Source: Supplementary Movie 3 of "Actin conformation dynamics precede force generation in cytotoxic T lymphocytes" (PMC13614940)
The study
The authors express two fluorescent F-actin probes in primary mouse cytotoxic T lymphocytes (CTLs, OTI mice) and combine them with traction force microscopy during migration and immune synapse formation, with and without cytoskeletal inhibitors.

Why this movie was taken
It is one of a set of four (DMSO control and three inhibitors). This CTL was treated with para-nitroblebbistatin (20 µM, added half an hour before imaging and kept in), which inhibits non-muscle myosin II. It is on a soft polyacrylamide gel (2.17 kPa) coated with the adhesion molecule ICAM-1. Yellow: eGFP-utrnWT, wild-type utrophin actin-binding domain. Magenta: mApple-utrnLAM, a mutant with altered F-actin binding. Their relative signal is used to report F-actin conformation. Cyan: fluorescent 0.2 µm beads in the gel. Single merged panel, spinning-disc confocal maximum intensity projection; 11 frames, printed clock 0 to 100 s, so about 10 s apart. Scale bar 5 µm.

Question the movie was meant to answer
With myosin II inhibited, what are the cell's shape and movement, and how are the two actin probes distributed over time?

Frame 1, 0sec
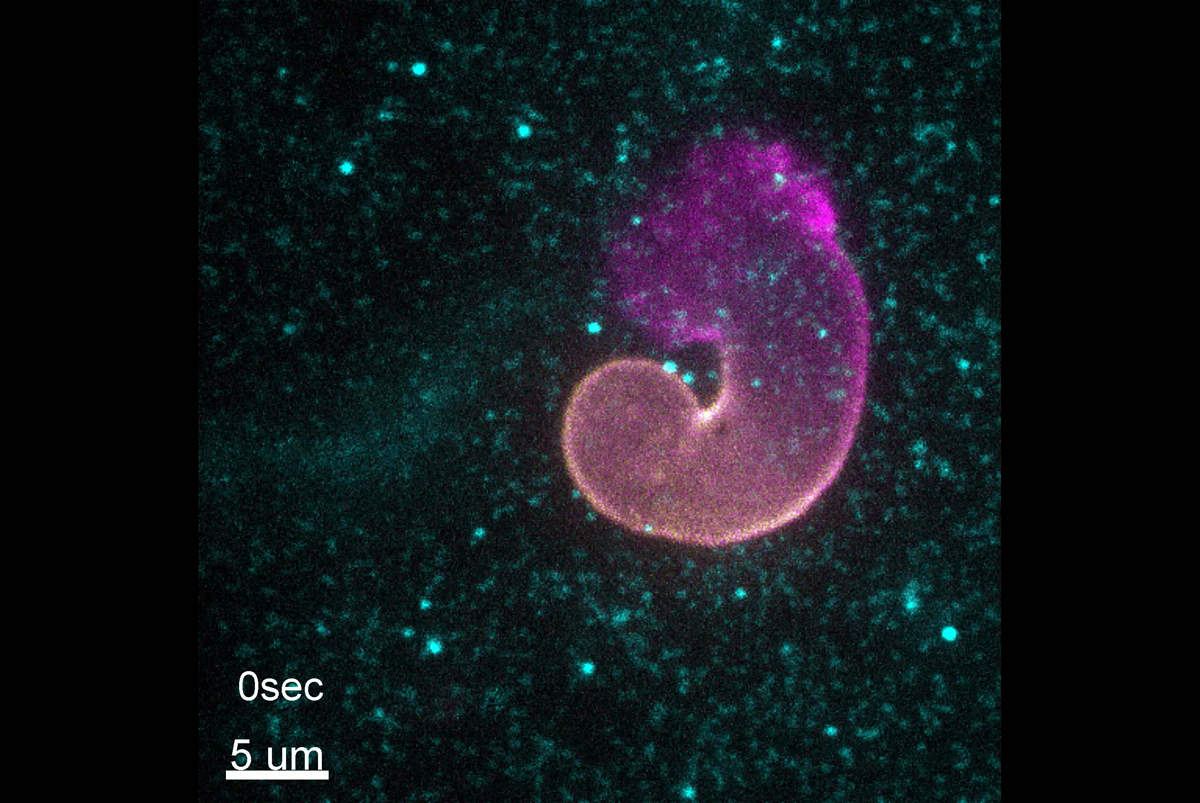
A cytotoxic T lymphocyte crawls by using its integrin LFA-1 to grip ICAM-1 on the gel while branched actin polymerises at the front. Myosin II normally contracts the actin cortex, squeezing the cell body and retracting the rear (the uropod). Here para-nitroblebbistatin has already blocked myosin II for about half an hour, so the experiment asks which shape, movement and actin organisation survive without that contraction. The two utrophin probes compete for F-actin; in other migrating cells the LAM mutant is relatively enriched at the leading edge and the wild type toward the rear.

The cell is strongly polarised and curled like a comma, about 20 µm long. One end spreads into a broad, ragged-edged sheet carrying mApple-utrnLAM and almost no eGFP-utrnWT, with the strongest LAM signal in a patch on its outer margin; this is probably the lamellipodium. The other end is a smooth, rounded lobe, probably the body and rear, where both probes outline a continuous cortex, and they peak together at the inner crease of the bend. Probe segregation therefore exists despite the inhibitor. Direction of travel needs later frames, and gel beads give force only against their relaxed positions.

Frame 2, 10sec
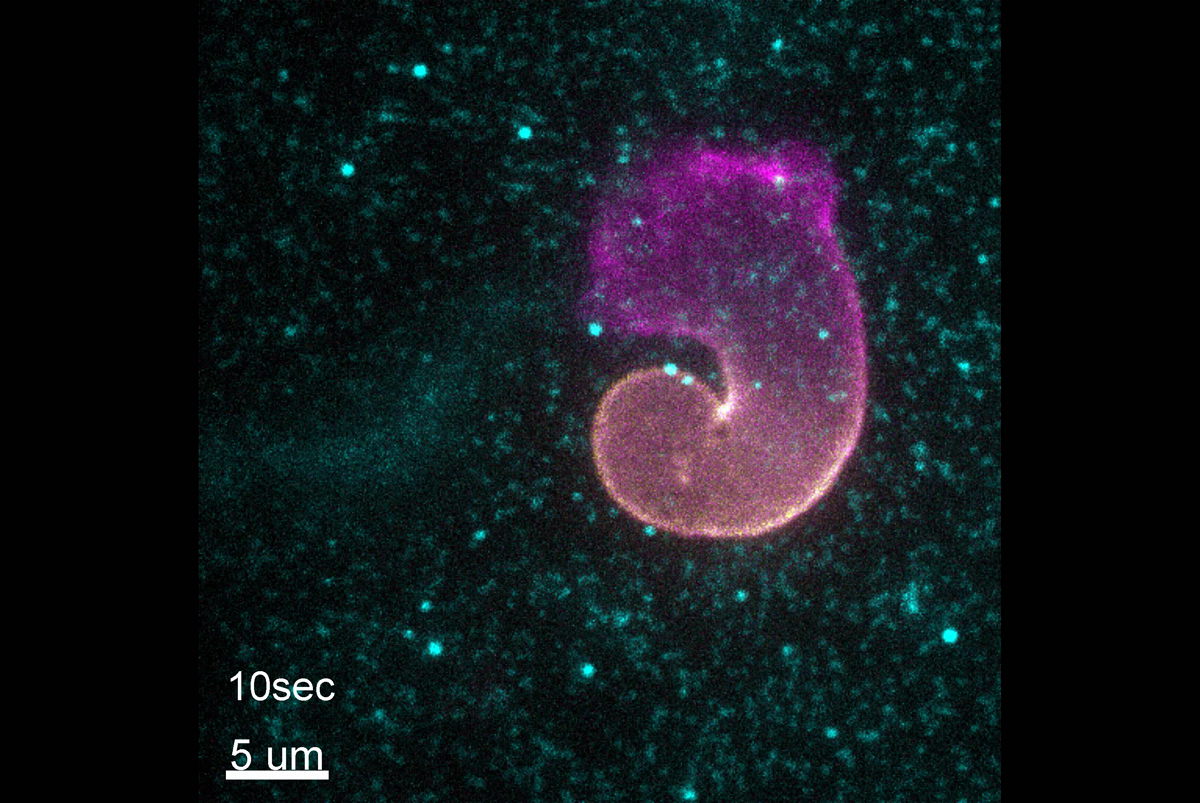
The T cell is crawling, which settles the earlier question of direction: the LAM-rich sheet leads and the rounded lobe trails. The sheet pushes its whole margin on the open side of the bend forward by about 1.5 to 2 µm and squares out at the opposite corner. Meanwhile the lobe's far end draws in by about 1.4 µm, roughly 9 µm/min, while the outer flank stays put, so the body follows the front around a curved path. Actin polymerisation can therefore still drive protrusion, and the rear can still follow with myosin II inhibited, probably pulled by membrane tension as weak adhesions release, although residual contractility is possible.

eGFP-utrnWT spreads along the outer flank from the rear, nearly doubling on its rear part while mApple-utrnLAM there changes little, so the cortex of this stationary edge is probably becoming rear-like. The strongest LAM patch has become a band along the front; each probe molecule binds actin for only about a second (in vitro, PMC7688639), so this reports where suitable filaments now are. Both probes still peak at the crease, which has shifted forward with the body. The beads show only a small uniform drift, so no local gel deformation is evident.

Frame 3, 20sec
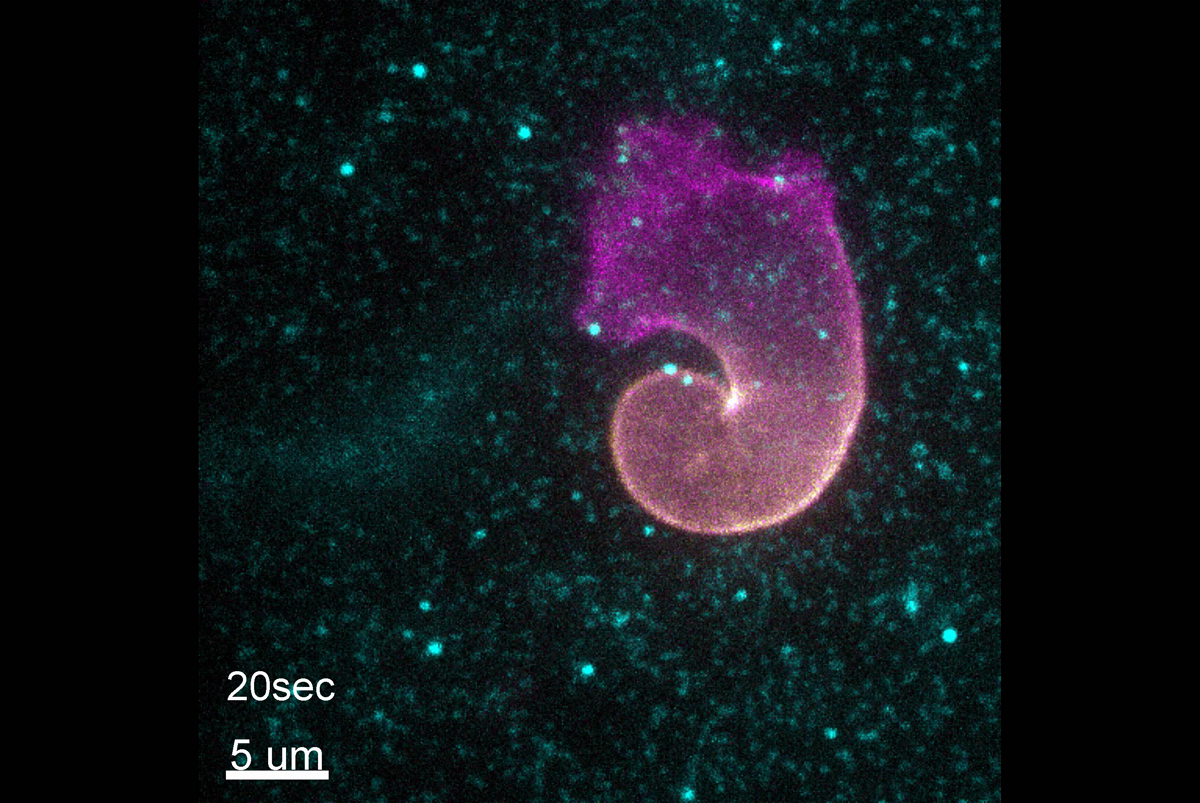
The lamellipodium is now advancing in one sector and giving way in the next, so actin assembly is being controlled locally along the front. The corner of the sheet farthest from the body on the open side pushes out by nearly 2.5 µm, while the adjoining margin falls back by a little under 1 µm and leaves a notch. The main thrust has thus moved away from the inner corner, which gains little. Branched actin nucleation has probably flared in the new sector. The notch probably reflects weak ICAM-1 adhesion there, with retrograde flow or membrane tension drawing the edge back, which need not require myosin II.

The new protrusion is filled with mApple-utrnLAM and has almost no visible eGFP-utrnWT; the earlier LAM band survives mainly as a line along the notch. Along the outer flank, which still has not moved, wild-type probe goes on climbing toward the front: level with the crease it is now more than twice its starting value, against about 15% for LAM. The rear lobe keeps its two-probe cortex and draws in another 0.9 µm, more slowly than before, as the bright crease creeps forward. Beads beneath the edges stay put, so no clear gel deformation is evident.

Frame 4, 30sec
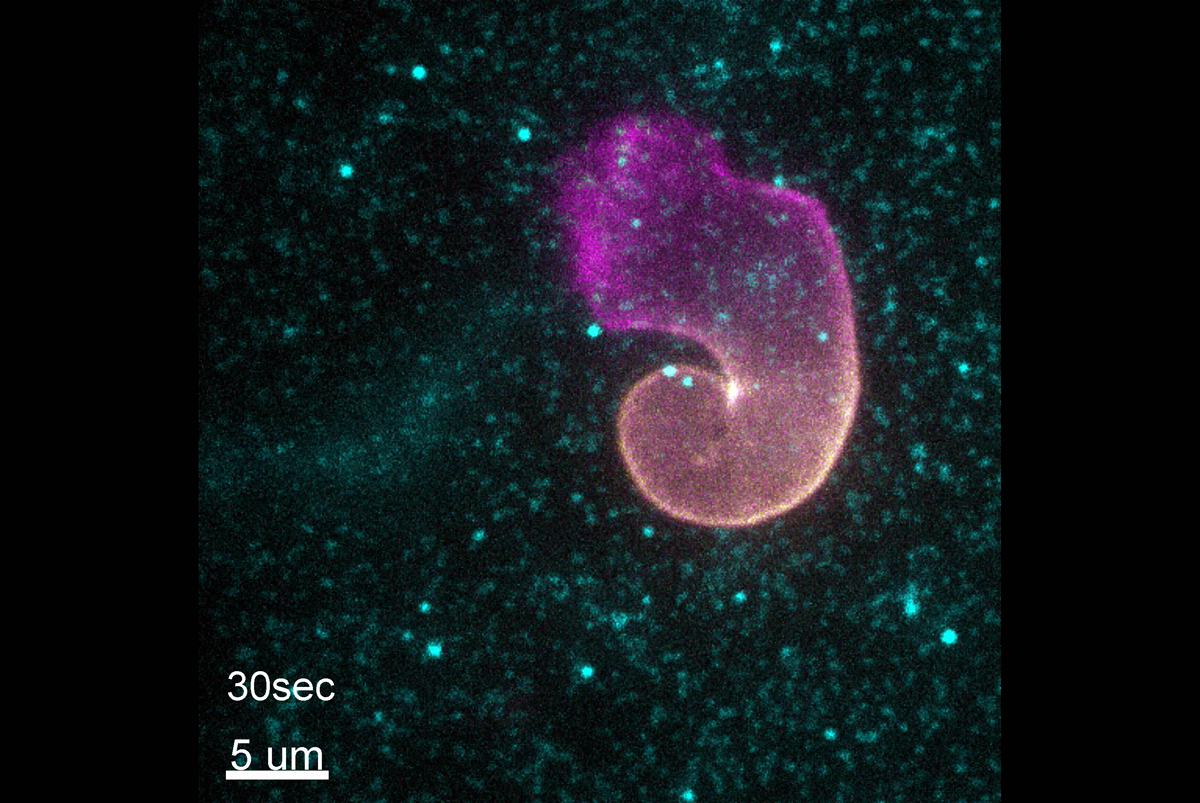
The T cell is concentrating its protrusion into one narrower front, as actin assembly continues in one sector while the sheet's two flanking corners are withdrawn. The margin facing the open side advances by about 1 to 2 µm, with strong mApple-utrnLAM and almost no eGFP-utrnWT. The inner corner falls back by nearly 1 µm, giving up its latest gain while keeping most of the first one, and the corner beside the notch falls back by about 1.5 µm, turning the notch into a shoulder. Limited membrane or actin supply, or local loss of nucleation, could explain this competition between sectors.

The withdrawn margins change from ragged to smooth, and both gain some wild-type probe, suggesting that lamellipodial edge is being replaced by cortex. Wild-type probe also extends further along the outer flank, which only now begins to move inward, by about 0.2 µm, so its enrichment there came before retraction. The rear draws in by about 0.4 µm and the bright crease creeps forward by a similar distance. The bead uncovered by the inner corner shows no recoil beyond the common drift, so any pull there was below what is visible.

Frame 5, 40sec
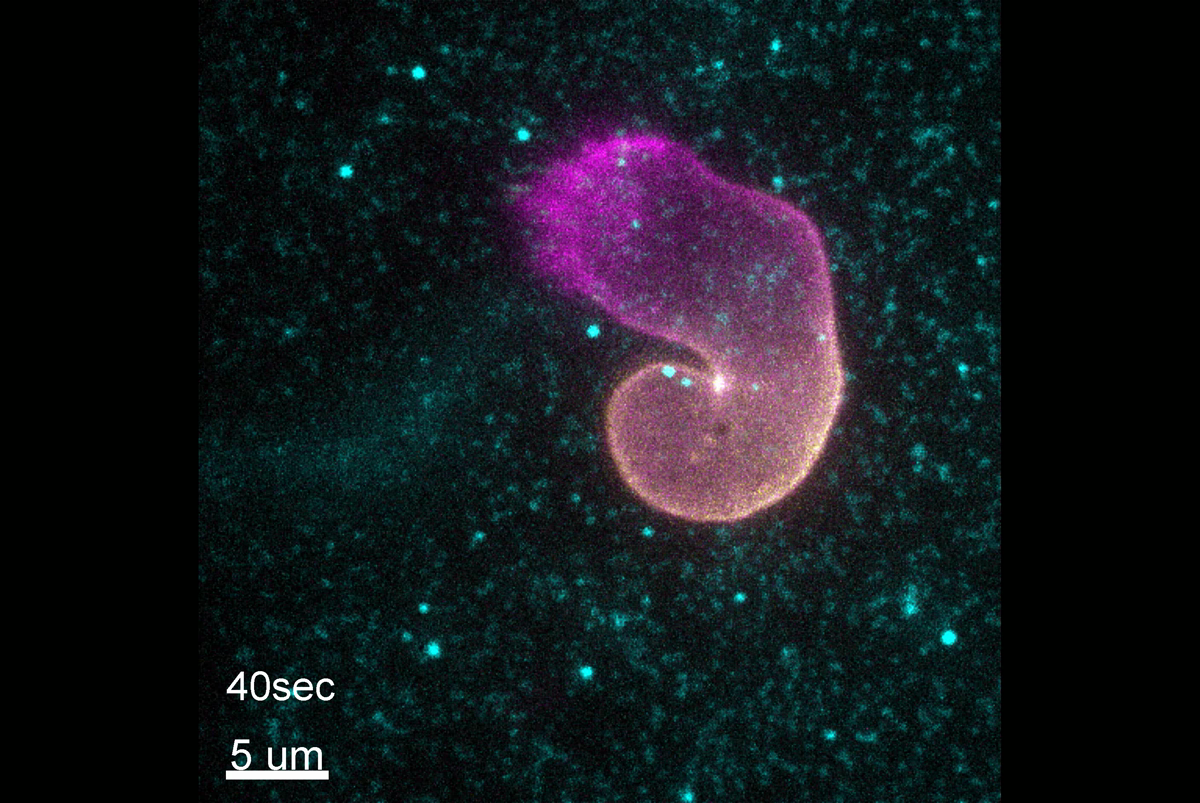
The T cell now moves as a unit: the single surviving lamellipodium points along one axis and the body is carried the same way. Its blunt front advances about 2 µm (roughly 12 µm/min), while the outer margin beside it falls back by a little over 1 µm and the inner one by about 0.6 µm, so the sheet becomes a tapered, smooth-sided front. A broad mApple-utrnLAM zone fills that front with almost no eGFP-utrnWT, consistent with actin assembly concentrated there.

The outer flank moves inward by about 0.7 µm, and the crease and the lobe's near side shift by 0.5 to 0.7 µm in the direction of the front. The lobe's bottom barely moves. This refines the earlier picture: the outer flank is now the main retracting edge, and it is also where wild-type probe is highest relative to LAM, while the lobe is carried alongside. The cell's working rear is therefore the convex flank. The front outruns the body, so membrane tension is probably pulling the flank in without myosin II, though residual contractility remains possible. The crease and two-probe cortex persist. Beads beneath the retreating flank show no clear displacement.

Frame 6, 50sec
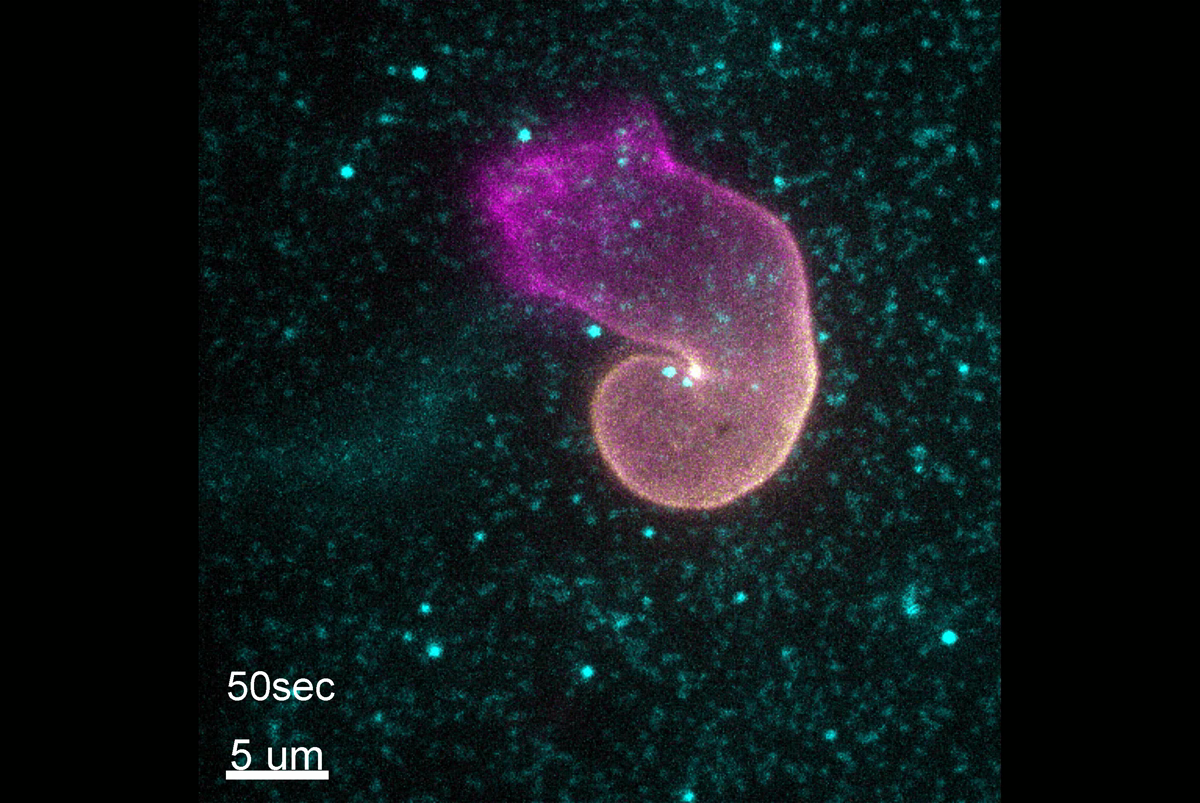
The T cell restarts lamellipodial growth along a wider front, while its body catches up faster than before. The front advances by about 2 µm, and a shorter, ragged, square-ended protrusion of about 1 µm grows from the margin next to the smooth shoulder. The narrowing into a single front was therefore temporary, and actin nucleation can switch back on within about 10 seconds. mApple-utrnLAM fills the front and new protrusion and is brightest along the front's inner side and at the protrusion's base, still with little eGFP-utrnWT.

The outer flank and the crease both shift by about 1.2 µm toward the front, and the lobe moves by 0.6 to 0.8 µm, its bottom now included. This rear movement fits protrusion-driven tension pulling the two-probe cortex forward despite the drug. The crease moves relative to stationary beads nearby, so it is probably a fold in the cell cortex and not a fixed ICAM-1 adhesion. A bead uncovered by the flank shows no visible recoil.

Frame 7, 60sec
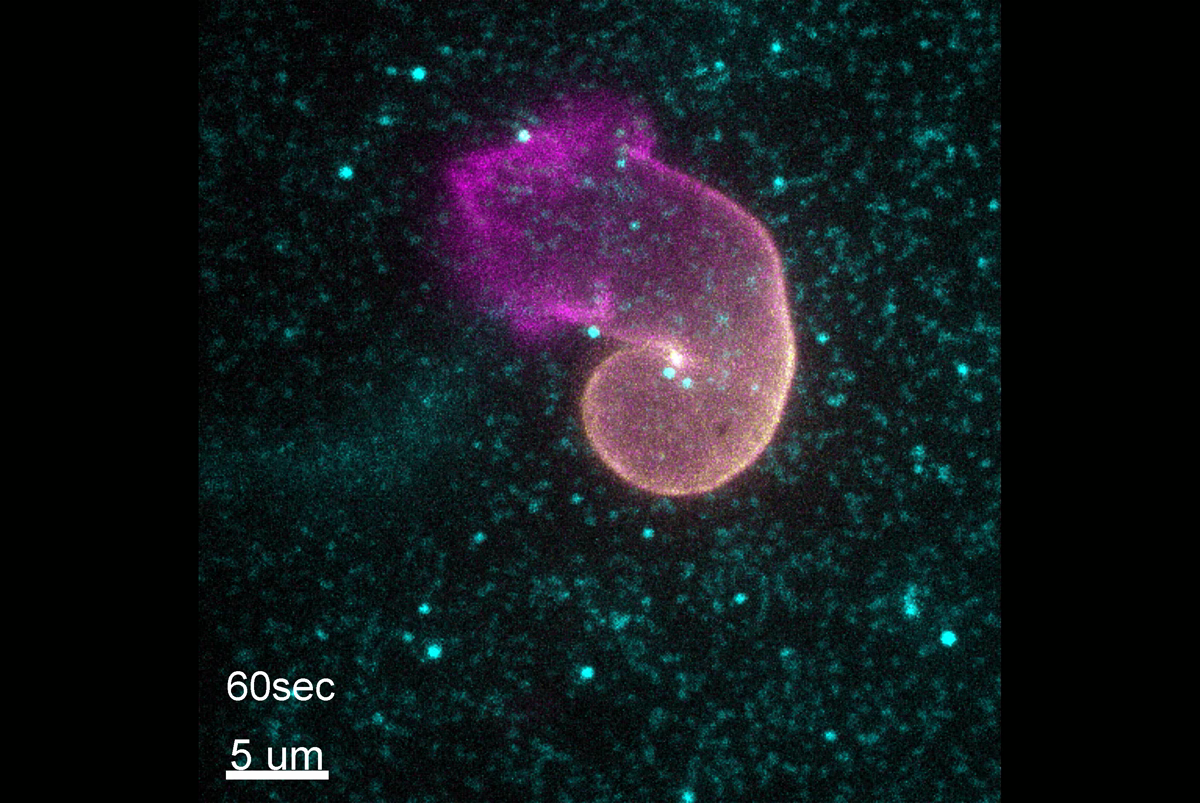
The T cell is broadening its lamellipodium on both sides of the front, so actin assembly has now restarted on the inner margin as well. That margin, smooth since the cell narrowed to a single front, bulges about 2 µm into the open side of the bend, while the leading tip advances about 1.7 µm. The new lobe carries mApple-utrnLAM with almost no eGFP-utrnWT. A bright LAM band runs along its base, near the former edge, so it may be older actin left behind as new network grew beyond it, or a ruffle.

The protrusion that appeared last frame spreads toward the front, while its rear corner and base retreat by only about 0.6 µm and begin to smooth. The outer flank and crease each move about 1.1 to 1.2 µm forward and the lobe's bottom about 0.6 µm, so the body sustains its pace despite the drug. The crease slides past two beads that stay put, supporting the cortical-fold reading, and no gel deformation is evident.

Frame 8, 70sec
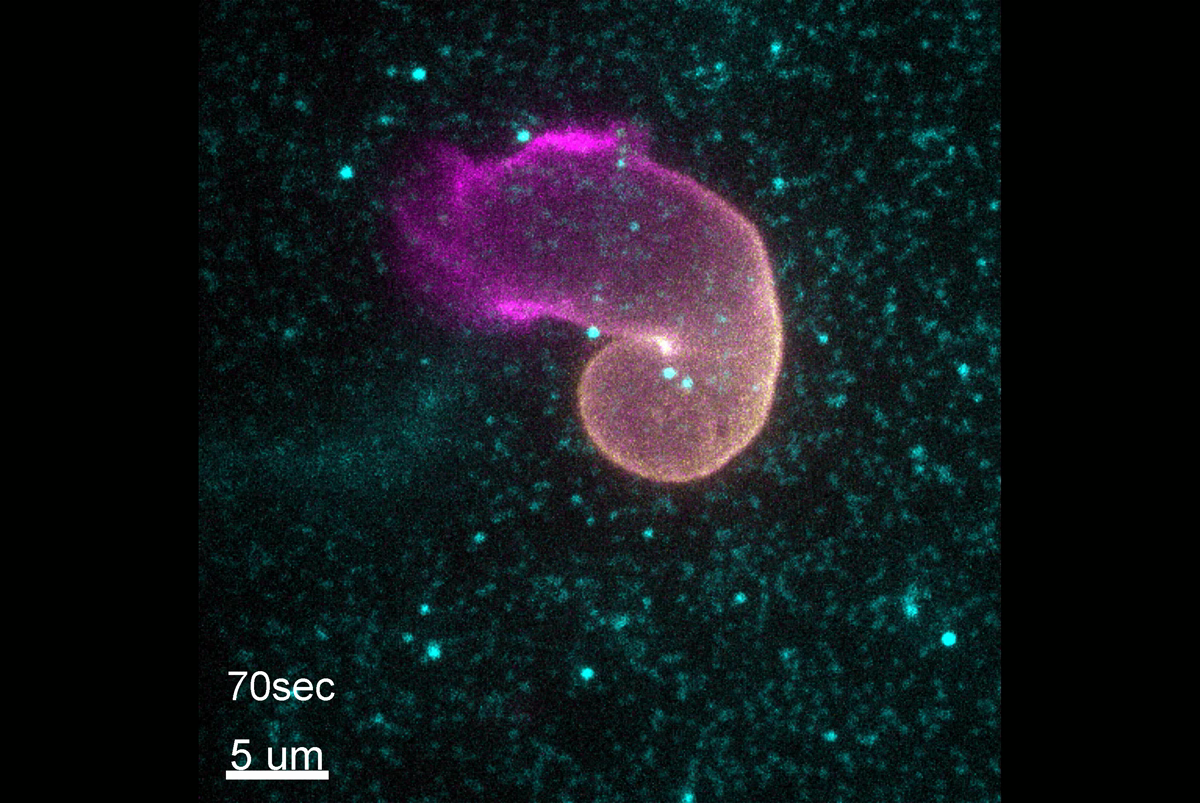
The T cell returns its protrusion to one leading sector, repeating the narrowing seen earlier. The front pushes out about 2.5 µm (roughly 15 µm/min), while the flanking protrusions on the outer and inner sides each fall back by about 1 µm. mApple-utrnLAM gathers into dense bands along both withdrawing margins, with little eGFP-utrnWT, so their actin is probably being compacted or folded up into ruffles as the edge collapses; a projection cannot separate these.

A LAM-rich streak stays almost where the outer corner of the front was, now 2 to 3 µm behind the new edge. This fits older actin being left nearly stationary over the gel while a dimmer new network assembles ahead, perhaps held by LFA-1 adhesions.

The outer flank and lobe bottom follow by about 0.6 to 0.7 µm and the crease by 0.8 to 0.9 µm, slower than before, so the front again outruns the body. The bead uncovered by the outer protrusion shows no visible recoil.

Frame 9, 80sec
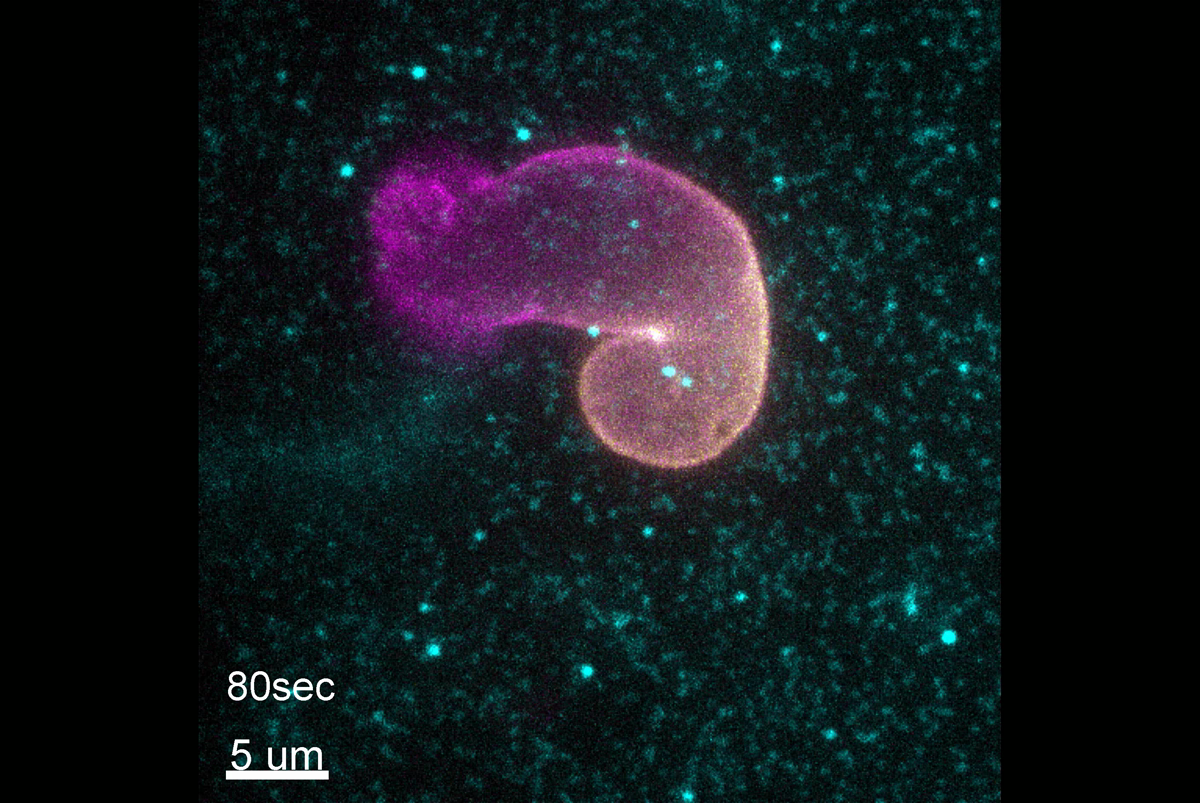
The T cell finishes withdrawing its outer side protrusion and dismantles the actin gathered there, while protrusion moves to the inner part of the front. The leading tip slows to roughly 1.5 µm in 10 seconds, a little over half its previous pace, as the front's inner corner fans out by about 2 µm. The outer margin falls back another 1 µm or so, and its dense mApple-utrnLAM band thins to a smooth line continuous with the flank. The band on the inner margin thins too, so both were short-lived, probably through depolymerisation or flattening of ruffles.

At the outer corner, LAM forms a loop about 3 to 4 µm across, with its rear side near the streak seen last frame. That streak may therefore belong to a curling ruffle or a macropinocytic cup, which weakens the idea of old actin held by adhesions.

The flank, crease and lobe bottom still advance about 0.5 to 0.7 µm, and the two-probe cortex persists. One bright bead beneath the sheet, now just behind the front, has crept about 0.1 µm toward the front since 40 s, while comparable bright beads elsewhere keep their places. The cell therefore probably deforms the gel slightly here, but a single bead cannot give force.

